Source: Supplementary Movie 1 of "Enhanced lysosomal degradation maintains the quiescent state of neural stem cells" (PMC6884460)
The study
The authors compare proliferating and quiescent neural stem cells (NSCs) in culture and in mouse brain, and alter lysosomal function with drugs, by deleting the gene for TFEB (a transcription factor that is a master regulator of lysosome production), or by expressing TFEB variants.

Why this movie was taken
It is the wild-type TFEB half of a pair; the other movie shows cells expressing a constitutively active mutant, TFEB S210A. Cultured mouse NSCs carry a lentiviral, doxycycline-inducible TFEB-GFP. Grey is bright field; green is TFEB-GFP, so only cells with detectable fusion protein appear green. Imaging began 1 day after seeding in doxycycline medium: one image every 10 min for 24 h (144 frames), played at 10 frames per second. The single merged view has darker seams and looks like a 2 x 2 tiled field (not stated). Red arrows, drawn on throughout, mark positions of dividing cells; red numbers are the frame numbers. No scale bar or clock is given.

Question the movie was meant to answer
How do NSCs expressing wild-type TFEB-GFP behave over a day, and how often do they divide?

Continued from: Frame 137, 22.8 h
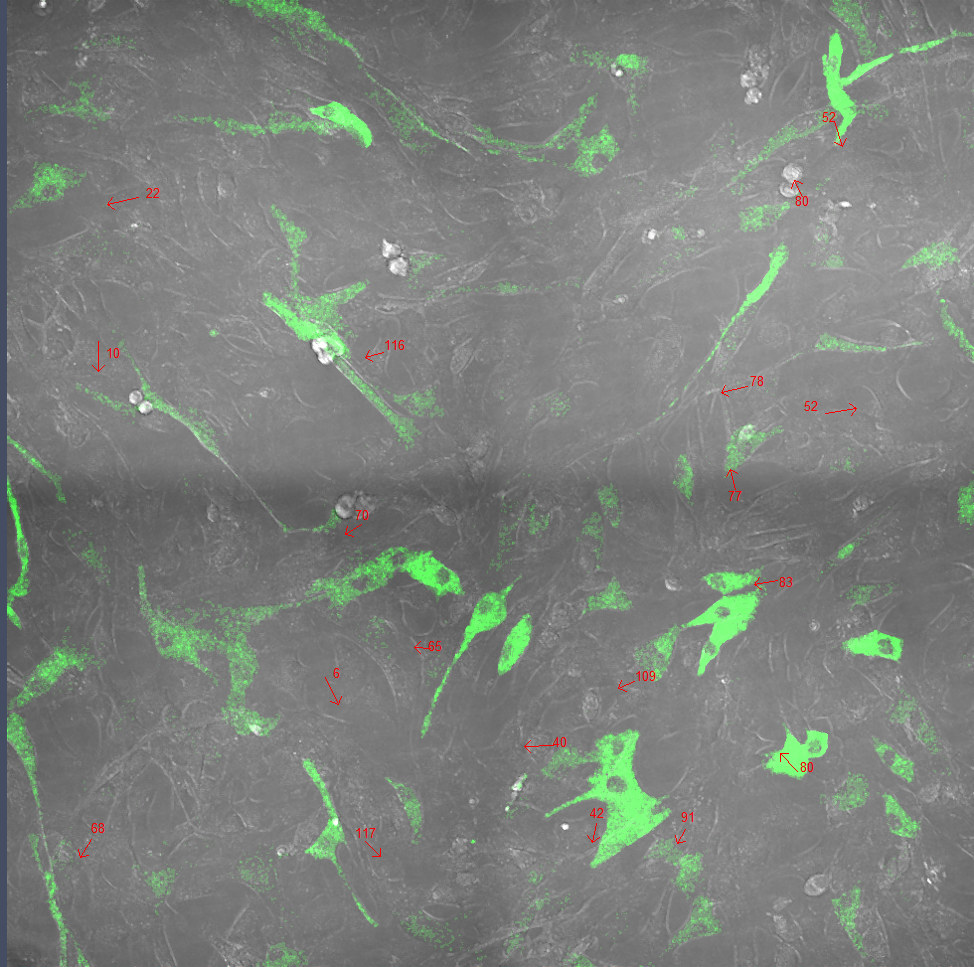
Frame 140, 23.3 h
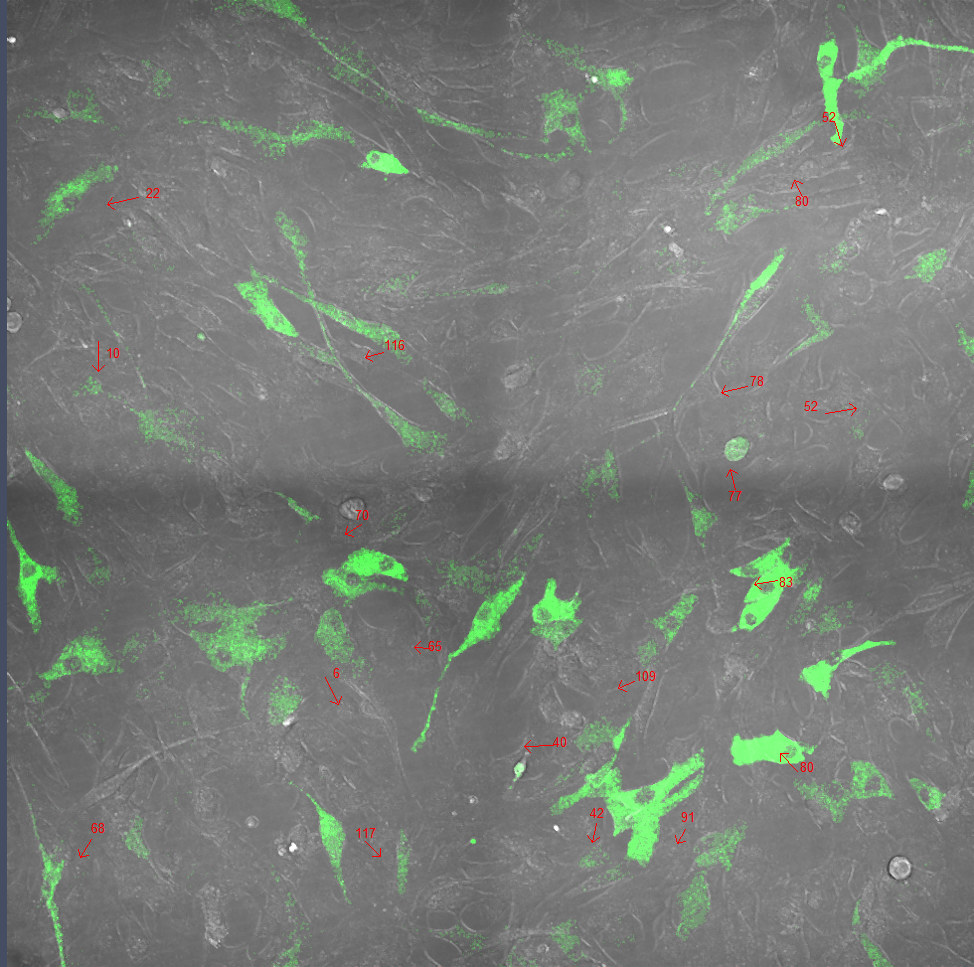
The mitotic burst resolves quickly: the TFEB-GFP-negative pairs near arrows 10 and 116 and at the upper arrow 80 have largely flattened by 23.0 h, and their daughters are lost among the spread cells by 23.2 h. A TFEB-GFP-expressing cell now follows. Beside arrow 77, a flat cell draws in by 23.2 h and is a smooth disc with signal throughout by 23.3 h, probably entering mitosis, with TFEB-GFP mixing through the cell as the nuclear envelope breaks down; no daughters are visible yet. It appears to be the flat expresser that lay beneath the pair near the lower arrow 52 and then moved here.

The dense remnant below arrow 40 is now a small bead between two fine tips and shows no sign of re-spreading, which strengthens the case for death. The brightest expressers keep remodelling their contacts. The cell below arrow 70 slides back as its link to the fainter group breaks, and the upper-left cell leaves the long process it touched. At arrow 42, the cluster forks while its upper arm thins to a strand, fitting new protrusion and retraction. The two arrow 80 cells overlap into one block. Nuclei remain dark where resolvable, including at arrow 83, so TFEB stays mainly cytoplasmic in interphase.

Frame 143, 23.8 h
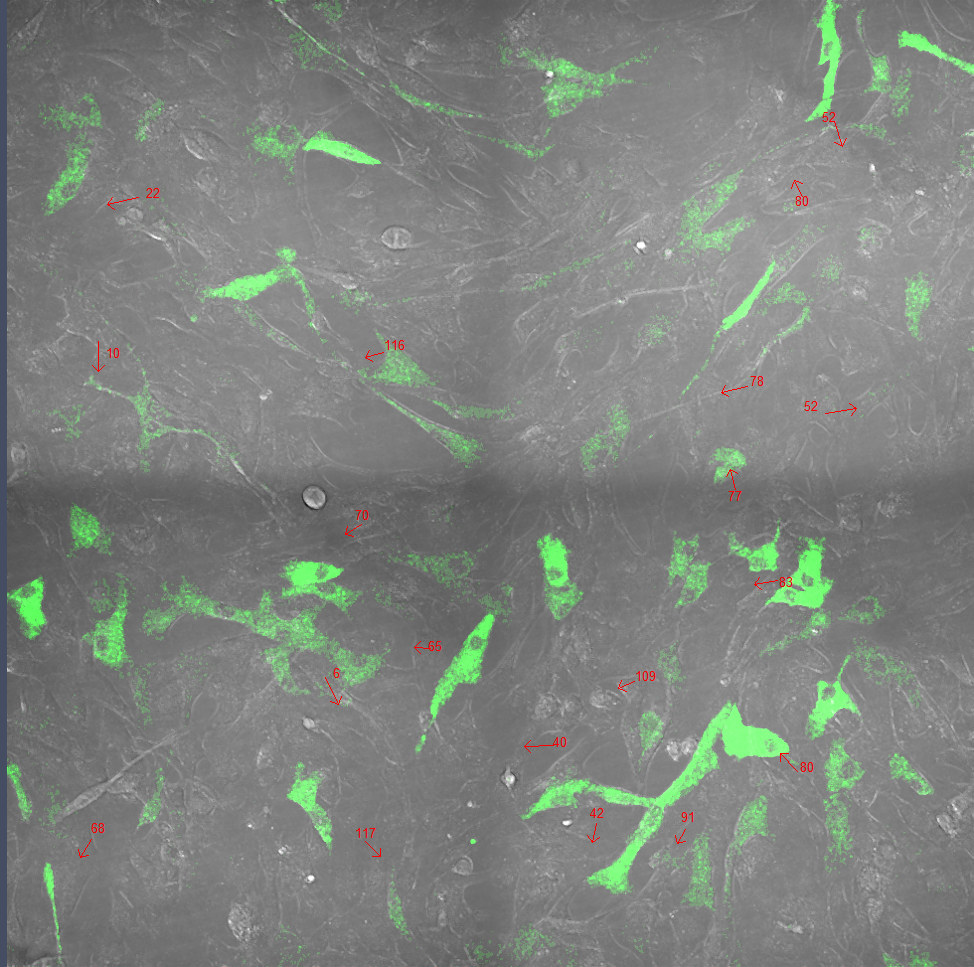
The TFEB-GFP-expressing cell beside arrow 77 completes its division, confirming the mitosis suspected from its rounding. Its disc becomes uneven by 23.5 h, two small expressing cells lie there by 23.7 h, and irregular, flattening signal replaces them ten minutes later, so cleavage and the start of re-spreading took about half an hour. Whether its daughters' nuclei exclude TFEB cannot yet be judged.

Cells without detectable TFEB-GFP also still cycle: one against the strap above arrow 91 is round at 23.7 h and a lumpy pair by 23.8 h, and another below the upper-left bright cell shows a bar, probably aligned chromosomes.

The brightest expressers remodel rather than divide. The arrow 42 cluster draws out into a thin Y whose upper arm reaches the arrow 80 block by 23.7 h, while the upper-left cell stretches into a spindle. Dark nuclei persist at arrows 80 and 83, so the day ends with wild-type TFEB still mainly cytoplasmic in resolvable bright interphase cells, in a motile, dividing culture.

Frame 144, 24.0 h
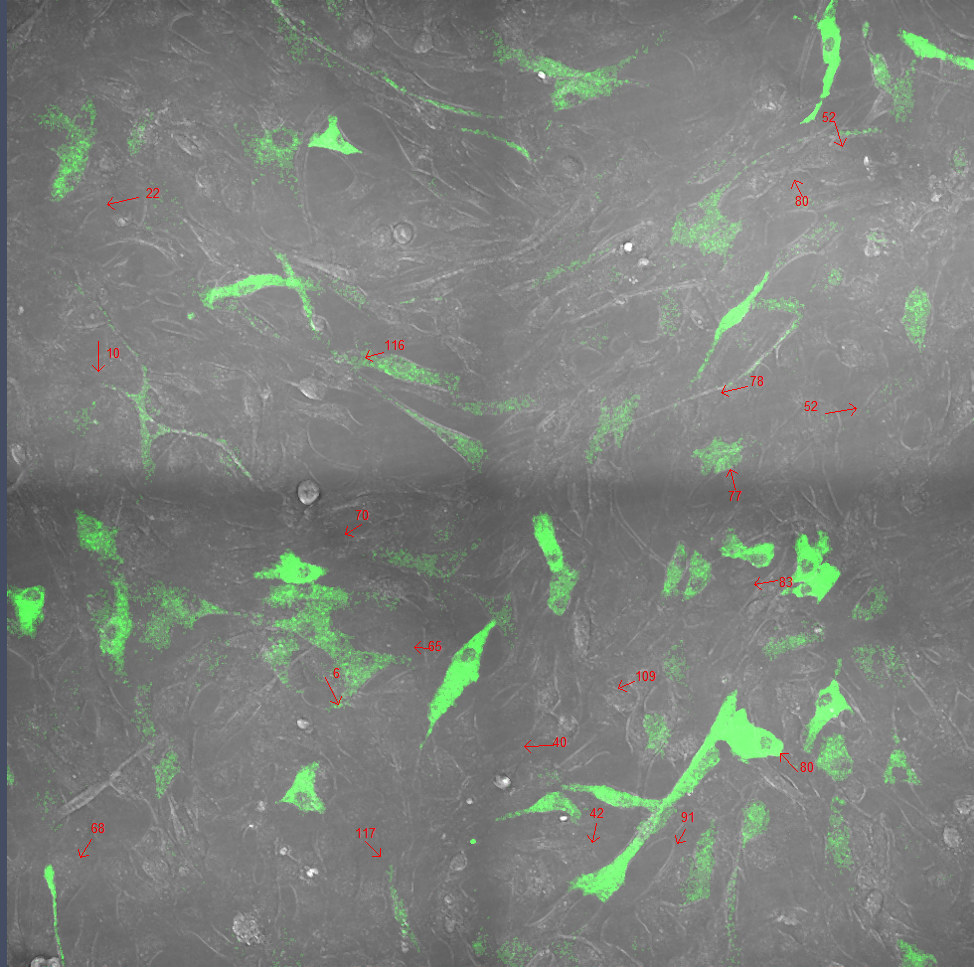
The TFEB-GFP expressers end the day still migrating, and the arrow 42 cluster shows it was several cells in contact: one limb of its Y parts into two tapering bodies in about ten minutes, while the long limb stays against the arrow 80 cells. The upper-left cell shortens from a spindle to a triangle. The arrow 77 division products continue to flatten, but their overlapping signal hides their nuclei. The shrunken remnant below arrow 40 has lost its TFEB-GFP signal, as a dead cell would. The TFEB-GFP-negative pair beside the strap has lost its rounded form, fitting daughters re-spreading; the barred cell at the upper left stays rounded, with no daughters yet.

Dark nuclei remain at arrows 65, 80 and 83, and in two fainter neighbours now better separated. Across the day, then, wild-type TFEB stays mainly cytoplasmic in resolvable interphase cells, probably through phosphorylation and 14-3-3 binding, and its expressers divide at both low and high levels. All nineteen arrows mark cells carrying TFEB-GFP, each numbered by the frame in which its daughters stand paired; the many divisions of non-expressing cells carry no arrow. Whether activated TFEB reduces division needs the S210A movie.

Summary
Adherent mouse neural stem cells run a proliferation programme alongside TFEB, which can switch on lysosomal genes only from inside the nucleus. Wild-type TFEB-GFP stays mainly cytoplasmic in the bright interphase cells whose nuclei can be resolved, from 0 to 24 h. Known work explains this by mTOR phosphorylation, including the human counterpart of mouse S210, and 14-3-3 binding (PMC6098152); the movie shows the location, not that mechanism. Expressing cells constantly extend, retract, meet and part, and division interrupts this only briefly.

Expressing cells divide from the first hour: arrow 6 at 0.8 h, 10 at 1.5 h and 22 at 3.5 h. Divisions continue at 6.5-8.6 h (40, 42, both 52), 10.7-11.6 h (65, 68, 70) and 12.8-13.8 h (77, 78, both 80, 83), when the brightest cells take part, then at 91 (15.1 h), 109 (18.1 h), 116 and 117 (19.3-19.5 h). Rounding, cleavage and flattening usually take only 20-30 minutes. Cells without detectable TFEB-GFP divide throughout, with the sharpest burst near 9.1 h and others near 16.6 and 22.7 h. One slender expresser near arrow 40 fragments and shrinks from 22.3 h, a probable death.

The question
The movie answers the behaviour part clearly and the frequency part partly. Expressing cells stay motile, keep TFEB-GFP mainly cytoplasmic and divide, at low and high levels. All nineteen arrows fall on cells carrying TFEB-GFP, and each number is the frame in which the daughters first form a pair. I found one further clear expresser division, unmarked, at arrow 77 (23.2-23.8 h).

About twenty divisions occur while separately visible expressing regions rise from about 20 to about 54, averaging 38. That suggests very roughly one division per two regions per day; touching cells merge and cells cross the field edge, so it is not a rate per cell. The companion S210A movie carries no division arrows and its fusion protein often fills the nucleus, consistent with fewer divisions when TFEB is active, but it has far fewer expressing cells.

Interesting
First, TFEB is excluded again rapidly after mitosis. At arrows 77, 109 and the lower 80, the dark nucleus is missing for three frames and is back one frame after the pair appears, within about ten minutes of cleavage. In other cells TFEB leaves the nucleus just before envelope breakdown and stays phosphorylated in mitosis while mTORC1 is off, probably through CDK1 (PMC7138195), so restraint may persist rather than be rebuilt. Confidence in the exclusion is high, in the mechanism low. Imaging every minute with a chromatin marker, with or without mTOR or late CDK1 inhibition, would test this.

Second, five marked divisions fall between frames 77 and 83, about an hour, and include several neighbouring bright cells. They could be related cells inheriting similar cycle timing and transgene levels, or chance. Confidence is low; tracking lineages backward or barcoding the lentivirus would distinguish these.

Third, visible expressers become about two to three times more numerous by 24 h. Continued induction, inheritance by daughters and immigration could all contribute. I am confident of the increase, not its cause. Tracking intensity per lineage, and withdrawing doxycycline, would separate them and supply the denominator for a division rate.

